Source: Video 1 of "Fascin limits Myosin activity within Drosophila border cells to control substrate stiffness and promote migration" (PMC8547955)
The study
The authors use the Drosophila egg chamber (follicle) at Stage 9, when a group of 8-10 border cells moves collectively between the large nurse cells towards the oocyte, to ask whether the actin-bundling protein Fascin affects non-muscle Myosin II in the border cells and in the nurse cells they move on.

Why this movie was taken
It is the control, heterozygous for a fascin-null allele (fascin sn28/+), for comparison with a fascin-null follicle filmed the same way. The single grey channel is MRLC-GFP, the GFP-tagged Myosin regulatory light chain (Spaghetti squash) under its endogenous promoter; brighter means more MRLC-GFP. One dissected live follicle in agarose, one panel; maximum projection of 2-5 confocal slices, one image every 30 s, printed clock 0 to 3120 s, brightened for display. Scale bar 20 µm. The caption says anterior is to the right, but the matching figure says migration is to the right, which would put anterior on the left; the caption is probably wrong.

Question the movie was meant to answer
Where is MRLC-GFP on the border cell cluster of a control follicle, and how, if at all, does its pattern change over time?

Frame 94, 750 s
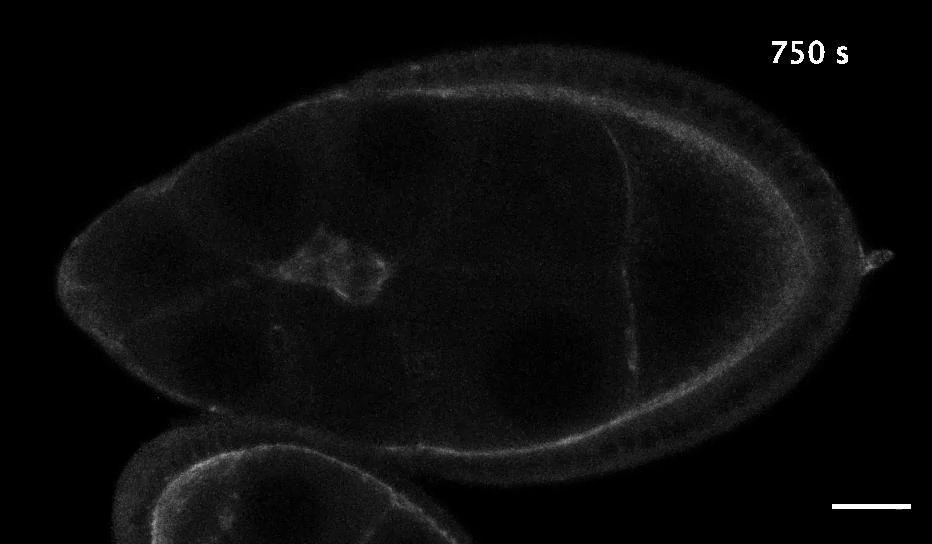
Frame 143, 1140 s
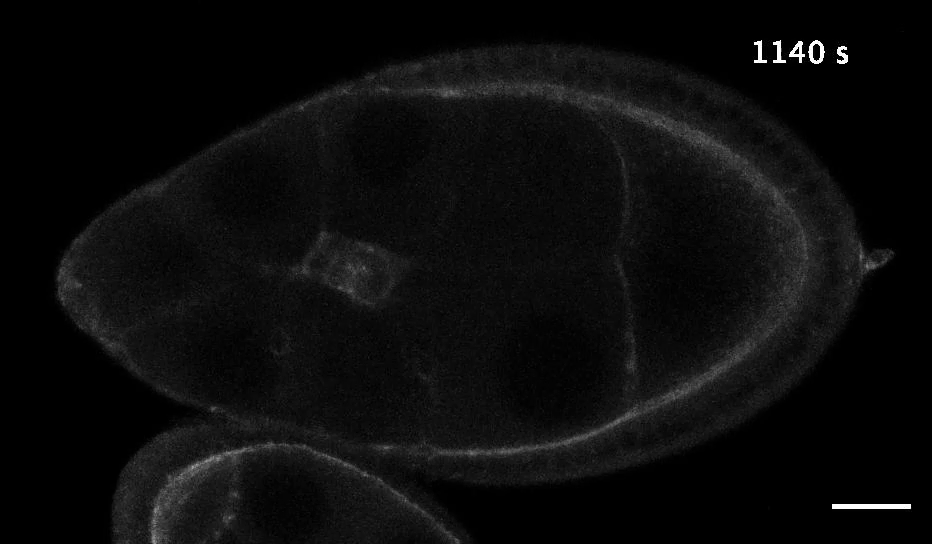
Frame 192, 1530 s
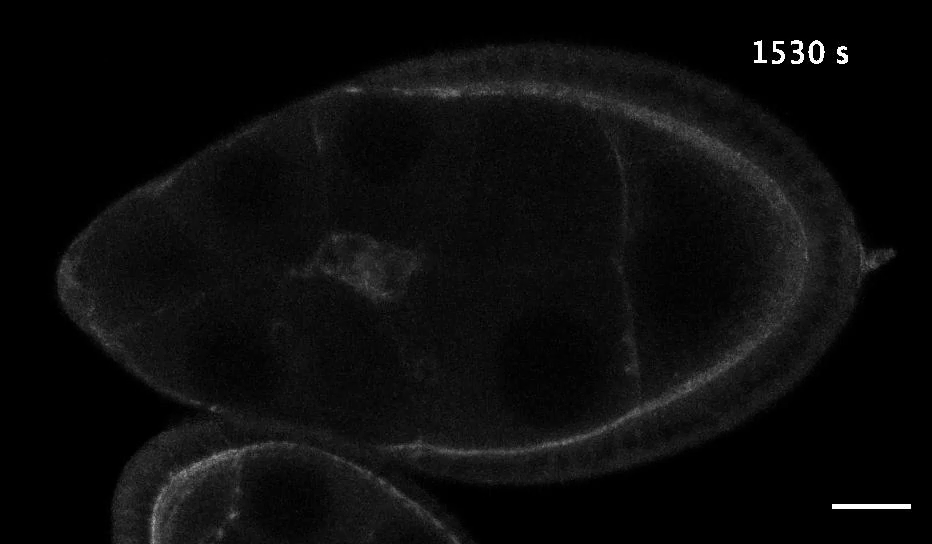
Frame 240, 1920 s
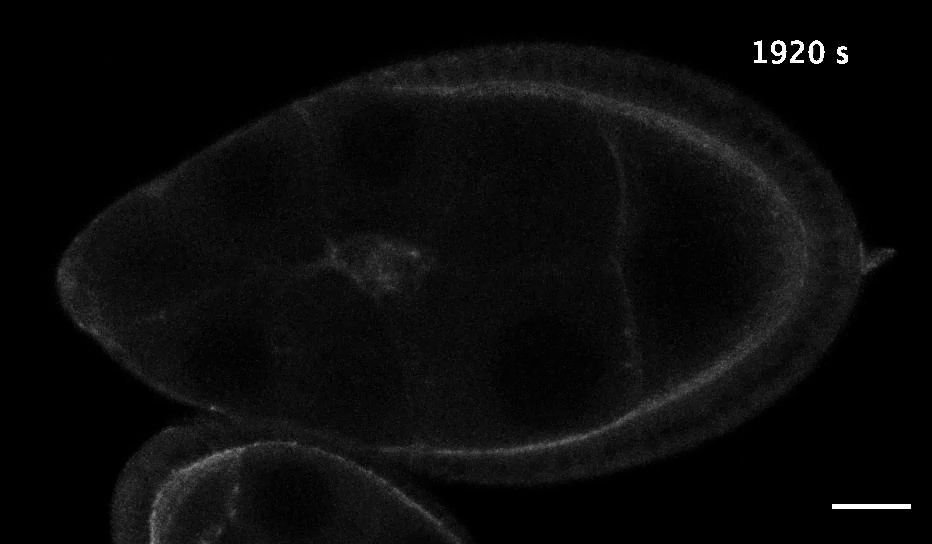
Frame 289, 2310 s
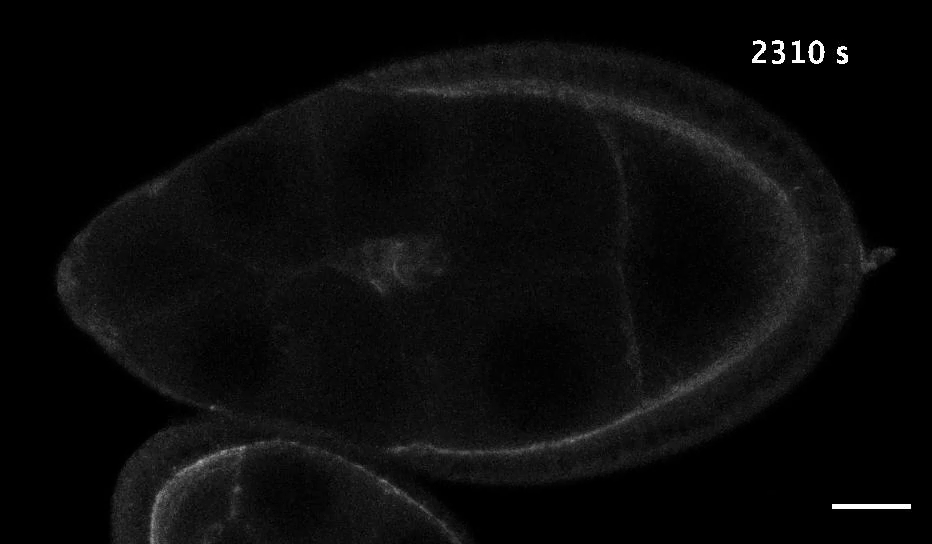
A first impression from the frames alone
One nurse cell boundary brightens twice, while border cell myosin is high nearby. Nurse cell cortices are otherwise faint, but this boundary is brighter at about 1290-1440 s and again at 1710-1800 s, about one and a half times its usual level the second time. The first rise overlaps the repeated flank assemblies and the second overlaps the rear streak. The inference is that nurse cells briefly recruit their own myosin where border cells pull or press, a two-way mechanical response between migrating cells and substrate. The brightening extends along the boundary away from the cluster, and another boundary brightens in the second episode, so a focus shift is a serious alternative.

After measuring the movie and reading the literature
A nurse cell boundary brightens, not border-cell driven
A boundary between two nurse cells does brighten twice beside migrating border cells, but the first glow is a short bar over 20 micrometres away, both could be local myosin or a change of viewing angle, and nothing measured ties them to a response to border cell force.

Tests first: whether nurse cells recruit their own myosin needs a membrane marker, z-stacks and germline-only myosin; none exists here. The tests that could be run do not support a response to border cells. All claims rest on one boundary with two events in one follicle, plus boundary counts in two movies.

As border cells squeeze between nurse cells, one nurse cell boundary does brighten twice. The first event (about 1150-1650 s) is a bar at most 7 um long, about 20-24 um from the cluster corner. Its contrast rises fivefold (3.9 to 18.7) while the stretch between bar and cluster stays flat. A pull passed along the boundary should not skip that stretch. The bar is near the size of ring canals seen face-on (5.1-6.6 um tall), shortens as it peaks, and a neighbouring ring canal shows a similar ring-streak-ring sequence. This suggests a ring canal in profile. But the bar's excess signal (about 3300-3800) exceeds every whole-ring measurement (1277-3011, two rings), which rotation alone should not do. A real local myosin patch, perhaps at a ring canal, is therefore at least as likely.

The second event (1680-1800 s) reaches the cluster: 3.8 before, 5.9 during, 2.1 after. The line narrows too, so integrated signal rises only 26%. Another edge of apparently the same cell rises then; distant boundaries do not. A tilt or shift of that cell and modest myosin recruitment are about equally likely.

The link to border cells is weak. Five cluster signals show no positive relation to the near boundary, even with lags to 300 s (p 0.56-0.95). Junction signal gives r=0.21, p=0.06. One of 14 comparisons is nominally positive, bar against lower flank (r=0.53, p=0.01), on the cluster's far side. In Video 2, brightening occurs on 3 of 3 touching and 4 of 5 non-touching boundaries; 1 of 2 touching and 1 of 4 non-touching boundaries follow cluster myosin. So contact does not predict it. With so few boundaries, a small effect cannot be excluded.

The source paper already concludes that border cells drive nurse cell myosin, from fixed phospho-MRLC after border-cell Fascin knockdown or Rok activation and draws it in Fig 8. Its live data concern puncta on the cluster. Nurse cell flickers and waves are known from dumping. What is left is minor: single boundaries fluctuate over minutes at Stage 9 in these two movies, cause untested.

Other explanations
1. Nurse cell myosin recruited by border cell pull or press (first reader): about 10%. For: the second rise reaches the cluster junction; the paper shows such coupling genetically; junction vs near boundary r=0.21, p=0.06; bar vs lower flank r=0.53, p=0.01, window r=0.34; in Video 2 one touching boundary follows the cluster (r=0.33 and 0.52, p=0.01). Against: cluster mean, bright spots, rear, front and top vs near boundary give zero-lag r -0.39 to 0.14 and best lagged p 0.56-0.95, and the bar gives r -0.65 to -0.08. The flank hit is 1 of 14 uncorrected comparisons, in effect one slow event, on the cluster's far side. In Video 2 a distant non-touching boundary follows the cluster as well (r=0.40-0.41, p=0.01), while the other touching one is negative (-0.34, -0.59).
2. Ring canal in profile or local tilt: about 40% (first rise), 50% (second); evidence above.
3. Whole-field focus shift: about 5%. Oocyte-boundary and posterior sharpness are flat (0.138-0.149; 0.126-0.136) and distant boundaries do not rise.
4. Bleaching, drift, repeated frames: excluded.
5. Border cell tail over the boundary: possible only at the junction.

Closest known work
Nearest: PMC8547955 (opened): same system and movie; border cell Fascin or Rok changes nurse cell pMRLC. Differs: fixed, averaged, genetic; no boundary timing. Left as new: only that single boundaries fluctuate over minutes in live Stage 9 follicles, cause unknown.
PMC10659369 (opened in part): nurse cell cortex is roughly uniform or static, then flickers and waves during dumping; germline-only myosin used. Differs: later stage, no border cells.
PMC3723691 (opened in part): myosin regulation limits germline ring canal constriction; a ring can look small because of focal plane. Differs: early cysts.
PMC10811798 (opened in part): fixed pMRLC on border cells and substrate. Differs: no dynamics in passages read.
Aranjuez 2016, Majumder 2012: not opened; known here only as cited in PMC8547955.

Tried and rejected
My first draft called the finding mainly optical; the total-signal test went against that for the first rise, so it was lowered from about 60% to 40%. The lower-boundary ring canal also gains total signal in the window containing its streak (1434 to 2393, then 1395), so that example is not pure rotation either. Free ridge tracker over rows 80-250 jumped at the cortex; replaced. One width fit (1500-1590 s) hit its bound and is unused. Nuclear area vs near boundary: p 0.07-0.99; anterior nucleus vs left arc r=0.31, p=0.01, one of eight uncorrected tests, so the tilt argument is weak. Video 2's rear link (about 5 to 24) may contain a border cell tail; it is one of the 3 touching boundaries in the event count but was left out of the correlation test. Video 2 tests: 12, uncorrected.

